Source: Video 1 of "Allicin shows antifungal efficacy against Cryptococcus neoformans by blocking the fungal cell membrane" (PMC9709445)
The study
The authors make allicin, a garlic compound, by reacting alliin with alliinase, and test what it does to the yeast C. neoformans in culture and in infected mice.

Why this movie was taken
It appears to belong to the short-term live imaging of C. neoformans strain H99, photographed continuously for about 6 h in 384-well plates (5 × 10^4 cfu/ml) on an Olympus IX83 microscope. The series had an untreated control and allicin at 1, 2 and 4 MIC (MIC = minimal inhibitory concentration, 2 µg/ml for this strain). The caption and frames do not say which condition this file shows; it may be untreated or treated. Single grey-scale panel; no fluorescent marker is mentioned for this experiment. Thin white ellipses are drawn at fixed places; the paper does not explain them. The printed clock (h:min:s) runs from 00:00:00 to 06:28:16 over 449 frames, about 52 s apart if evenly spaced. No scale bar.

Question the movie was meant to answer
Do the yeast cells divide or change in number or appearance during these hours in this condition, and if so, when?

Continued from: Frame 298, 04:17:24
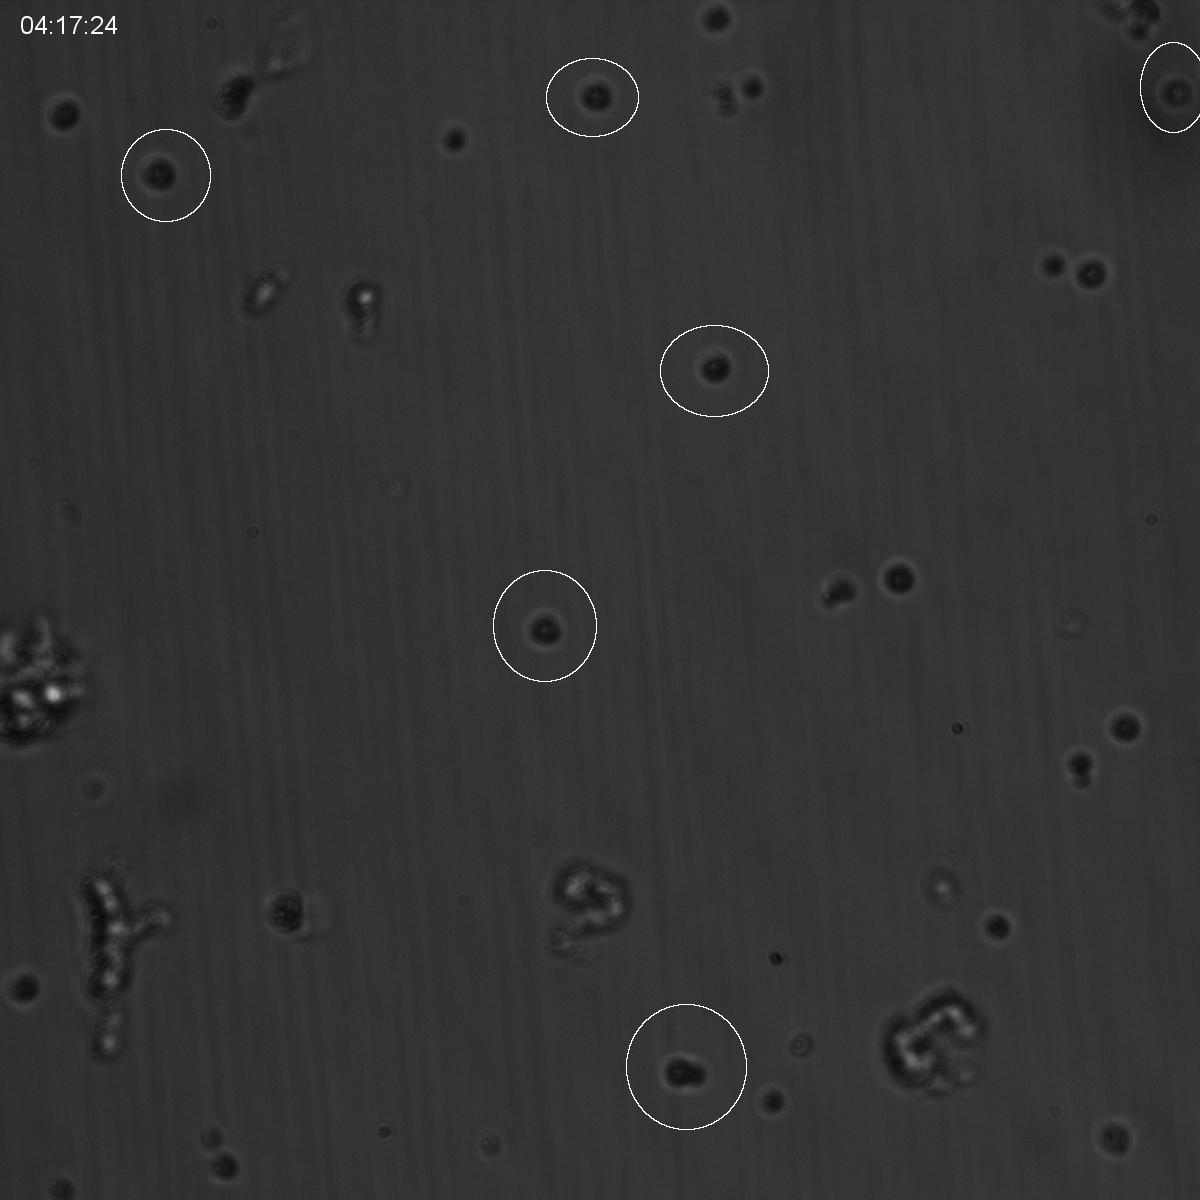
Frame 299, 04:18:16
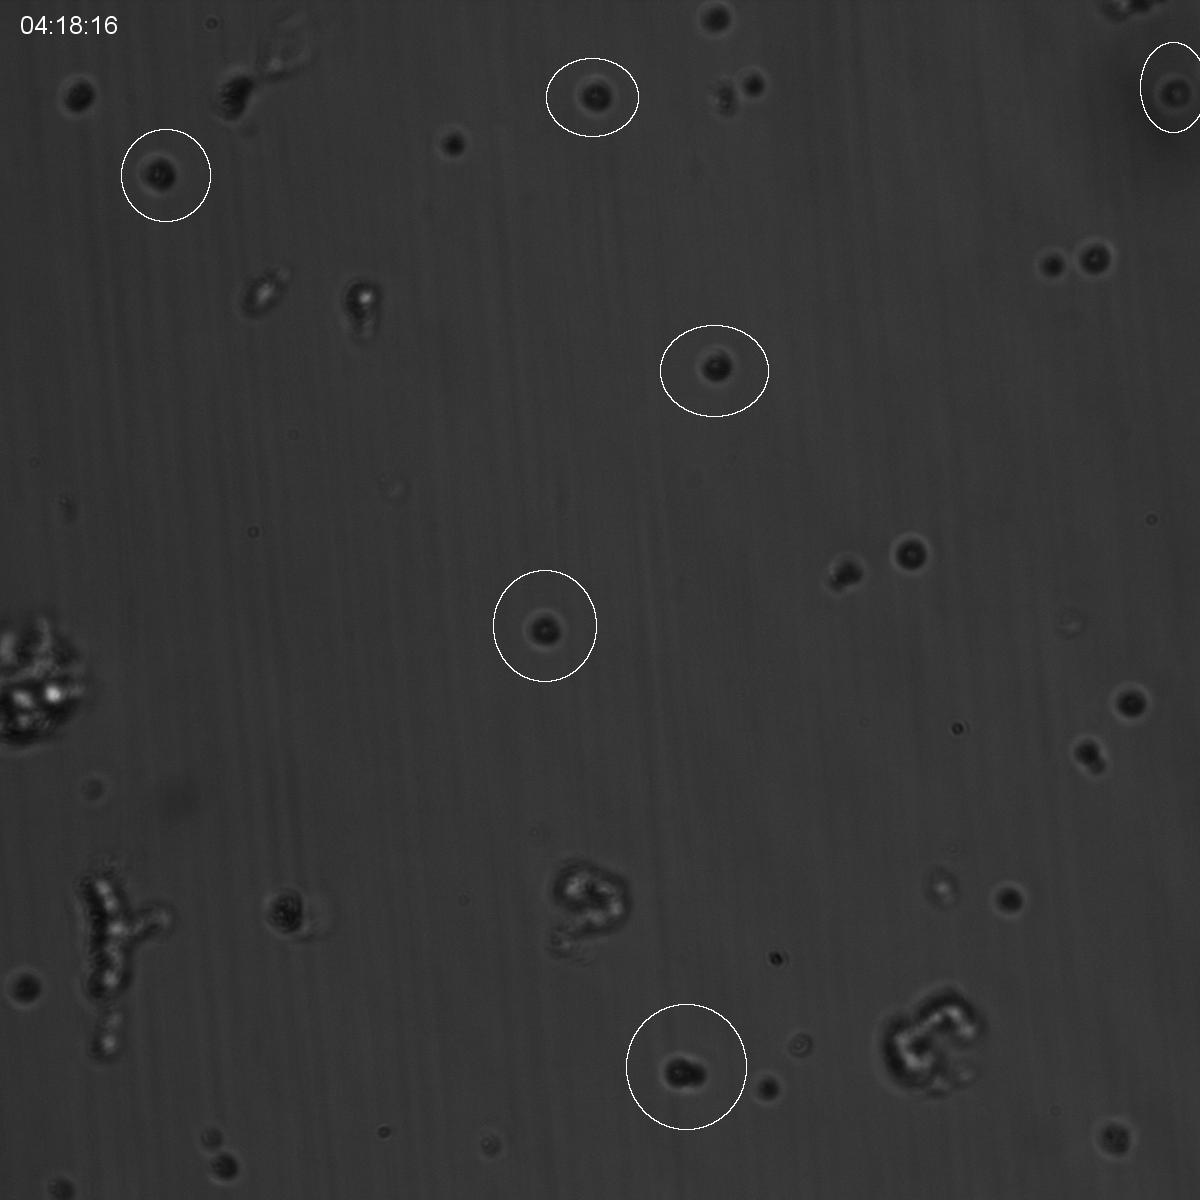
The shared current is still carrying loose yeasts past anchored ones, and it now separates two of the apparent partnerships. The single cell beside the long-stationary cell right of the middle-right ellipse slid about half a diameter toward the top of the field while its neighbour stayed put. This independent motion argues against mother and daughter and supports a passing encounter.

Both drifting two-part bodies lag behind the singles that overtook them, and the gaps are widening. The two-part bodies probably lie closer to the floor, in slower fluid, or brush against it. The right-hand one also swung its smaller part from below to lower right without separating, which fits a mother rolling with its bud, or firm adhesion.

The ringed single cells remain unbudded and the lowest pair unchanged. Fifty-two seconds adds nothing to the case for slow or paused growth.

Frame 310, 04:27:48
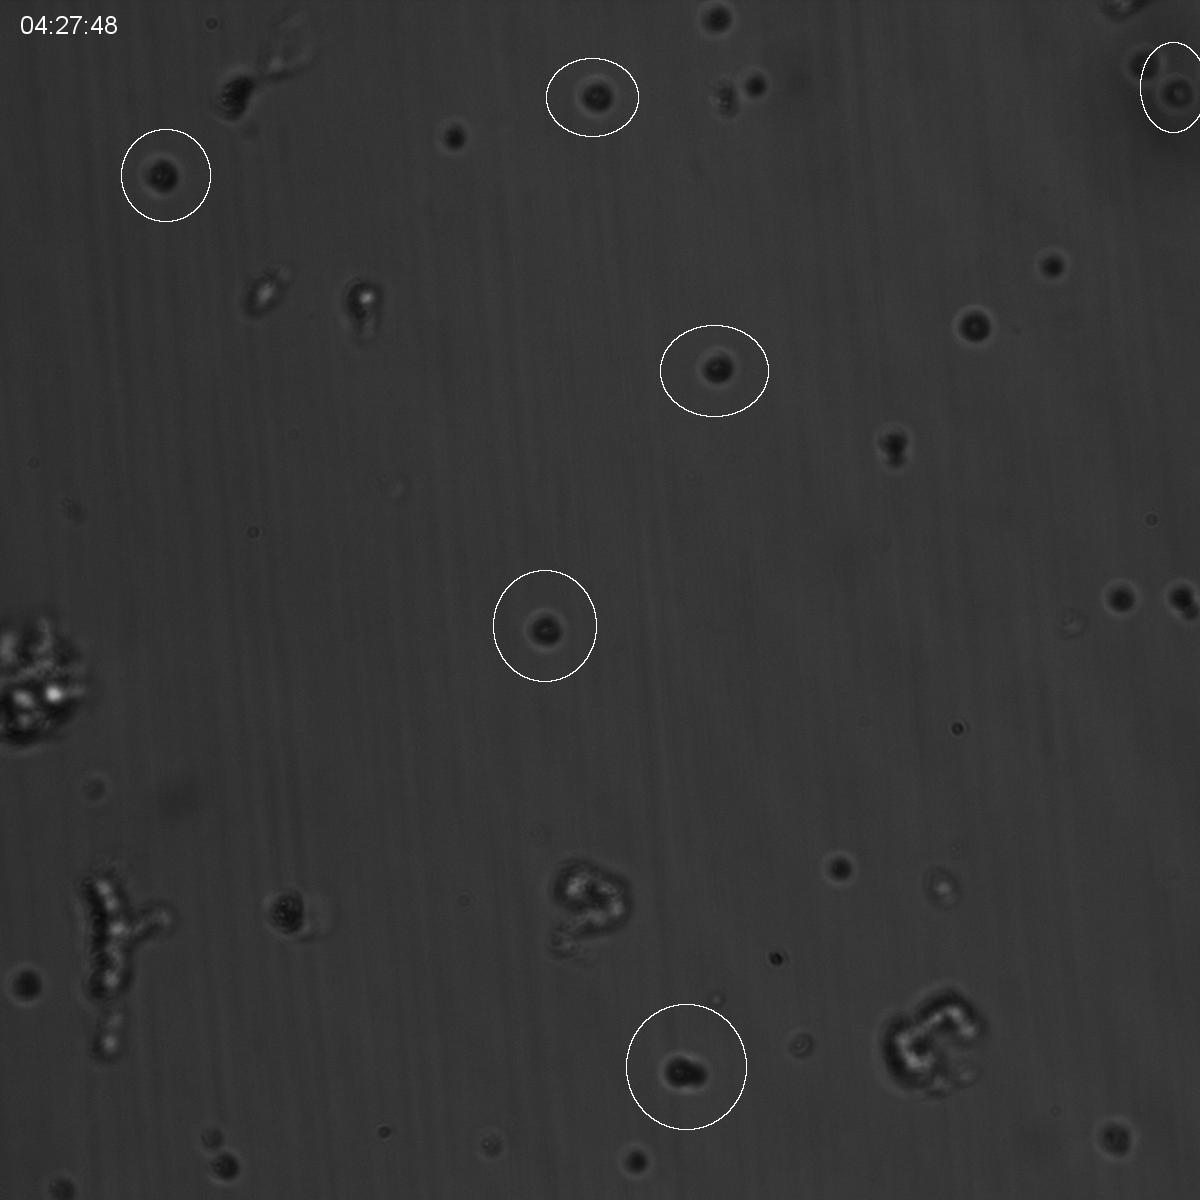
The shared current is again rearranging loose yeasts, and the separation of the neighbours above the long-stationary cell is now complete. The single that had lain beside that cell drifted up to the ringed cell at the far upper right, where it could pass for a new daughter but is a visitor.

Both two-part bodies travelled only about 60% as far as nearby singles, supporting slower fluid near the floor or contact with it. The right-hand one lost its first companion, which left the field, and a different single caught up with it from below. The other rocked its smaller part between lower left and directly below without detaching. This rocking also fits intermittent floor contact. Neither body's smaller part clearly grew.

One loose cell cleared the lowest ring and another entered from below, while the loose cell near the upper-left ring dropped from view, which is not evidence of death. Ringed singles remain unbudded and the lowest pair unchanged; slow or paused growth still fits, without a known cause.

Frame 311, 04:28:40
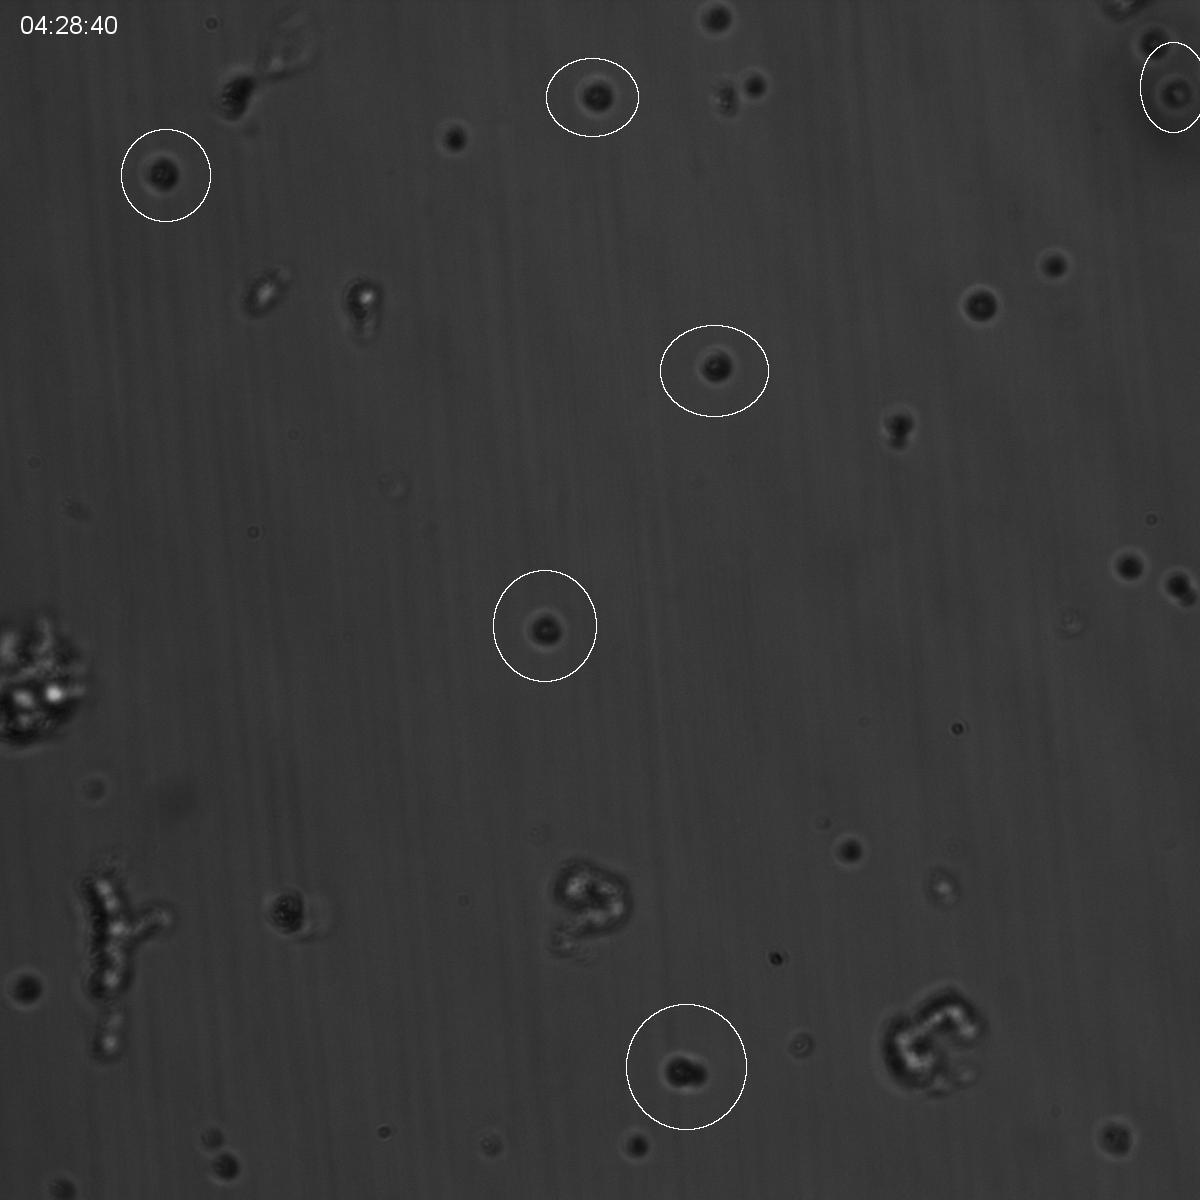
The current is still carrying loose yeasts past anchored ones, and it is now separating the visitor from the ringed cell at the far upper right. The visitor slid most of a cell diameter toward the top of the field while its neighbour held still, confirming a passing encounter rather than a birth.

At the right edge, the single that had drawn level with the two-part body travelled about one cell diameter and pulled ahead, while the two-part body moved less than half as far and edged sideways. Floor contact or slower fluid near the floor could explain this lag. The other two-part body nearly matched the nearby single, so the 60% speed ratio noted earlier is not a fixed property of joined cells; intermittent floor contact fits better. Both kept their smaller parts attached, without clear growth.

Ringed singles remain unbudded and the lowest pair unchanged; 52 seconds adds nothing to the case for slow or paused growth.

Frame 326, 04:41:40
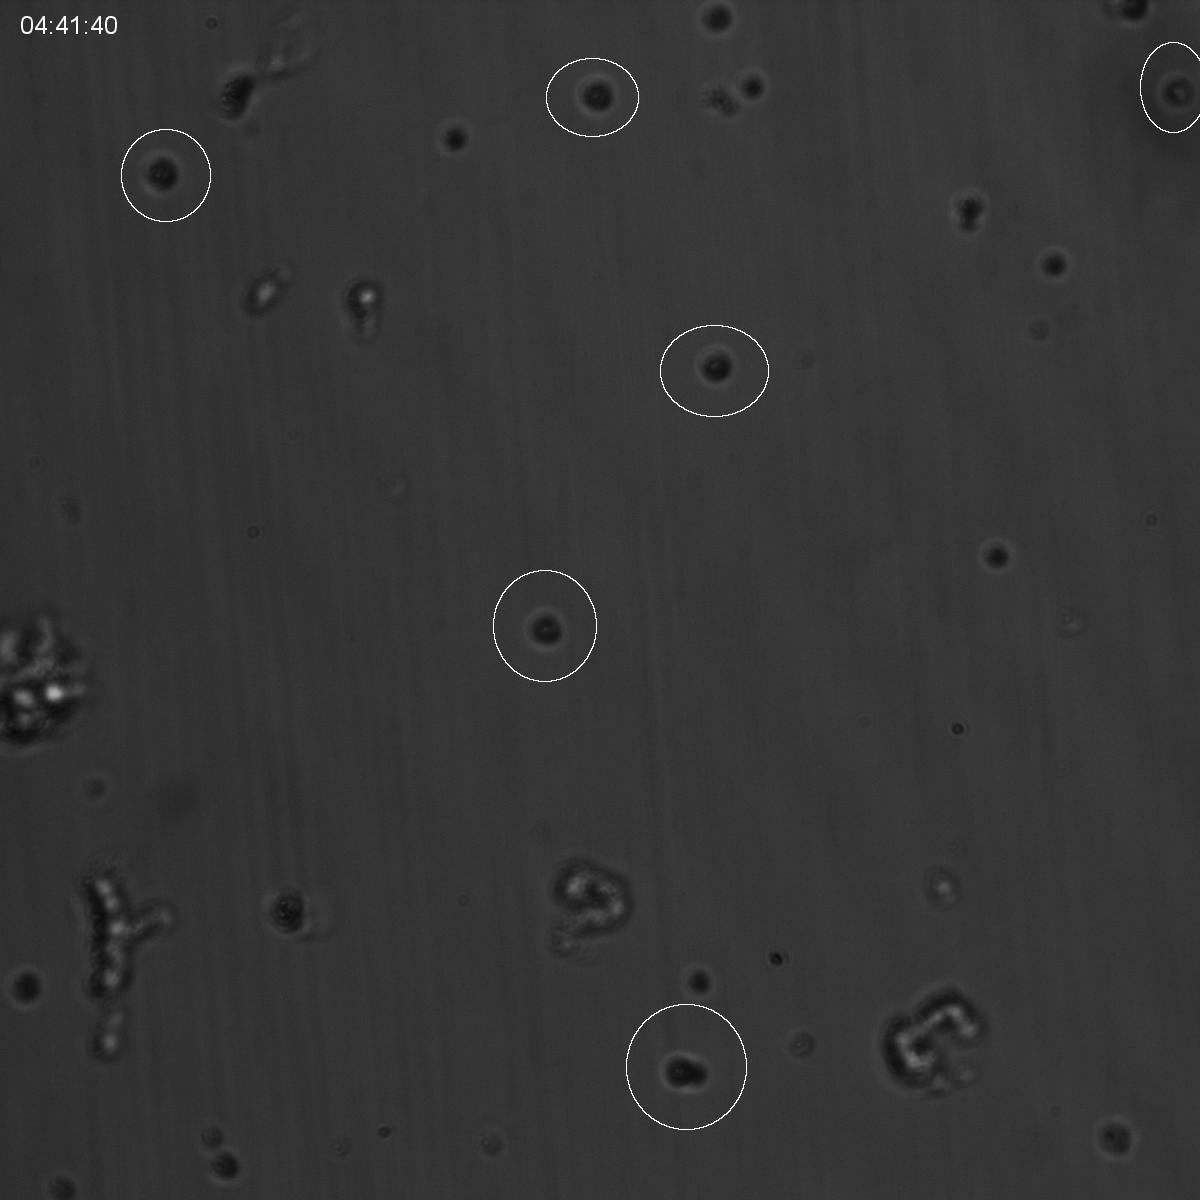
The ringed yeasts remain anchored and unbudded while the current sweeps visitors past them, so slow or paused growth still fits, without a known cause. The central cell has now been single for over four and a quarter hours. A loose single cell crossed the lowest ring close to the joined pair, then continued beyond it by 4:41; the pair neither moved nor clearly enlarged, so both its hold and its bond look firm.

The remaining two-part body covered only about 70% of the distance of two faster singles, making its near match in the previous interval a brief fluctuation. Its smaller part swung from below to the left and back, consistent with intermittent floor contact. The single crossing the lowest ring travelled only about half as far as those faster singles, so lagging is not unique to joined cells; local drag or slower flow probably contributes.

The right-hand two-part body and its companion left the field, as did the visitor beside the far upper-right ringed cell; their loss is not death.

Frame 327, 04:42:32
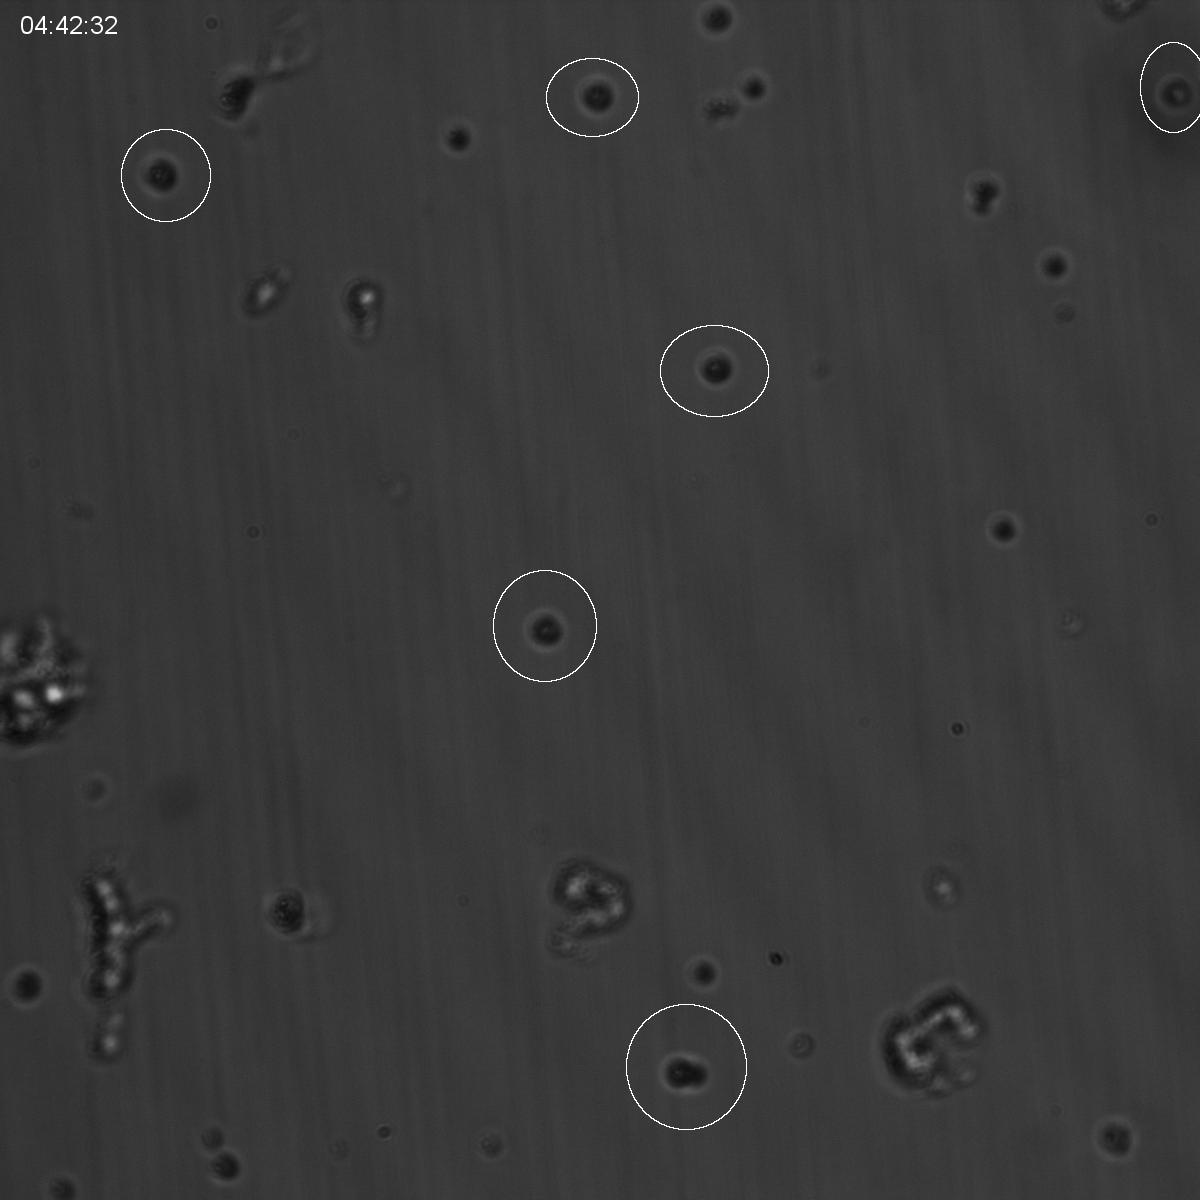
The current is still moving loose yeasts past anchored ones, with no sign of division. The single cell below and to the right of the middle-right ring travelled almost a cell diameter toward the top of the field. The two-part body moved slightly less, edging sideways, and its parts tilted together without separating or visibly growing. The single above the lowest ring covered less than half a diameter, again showing that slow drift is not unique to joined cells.

The long-stationary cell right of the middle-right ring held its place while a faint, out-of-focus body passed close below it in the image; that body probably lies at another depth, so their closeness is not budding. Another faint body nearby stepped toward the lower right, but over the previous three minutes it had edged the other way, so the step is probably jostling of a small, light particle rather than a reversed flow at another depth.

Ringed singles remain unbudded and the lowest pair unchanged; 52 seconds adds nothing to the case for slow or paused growth.

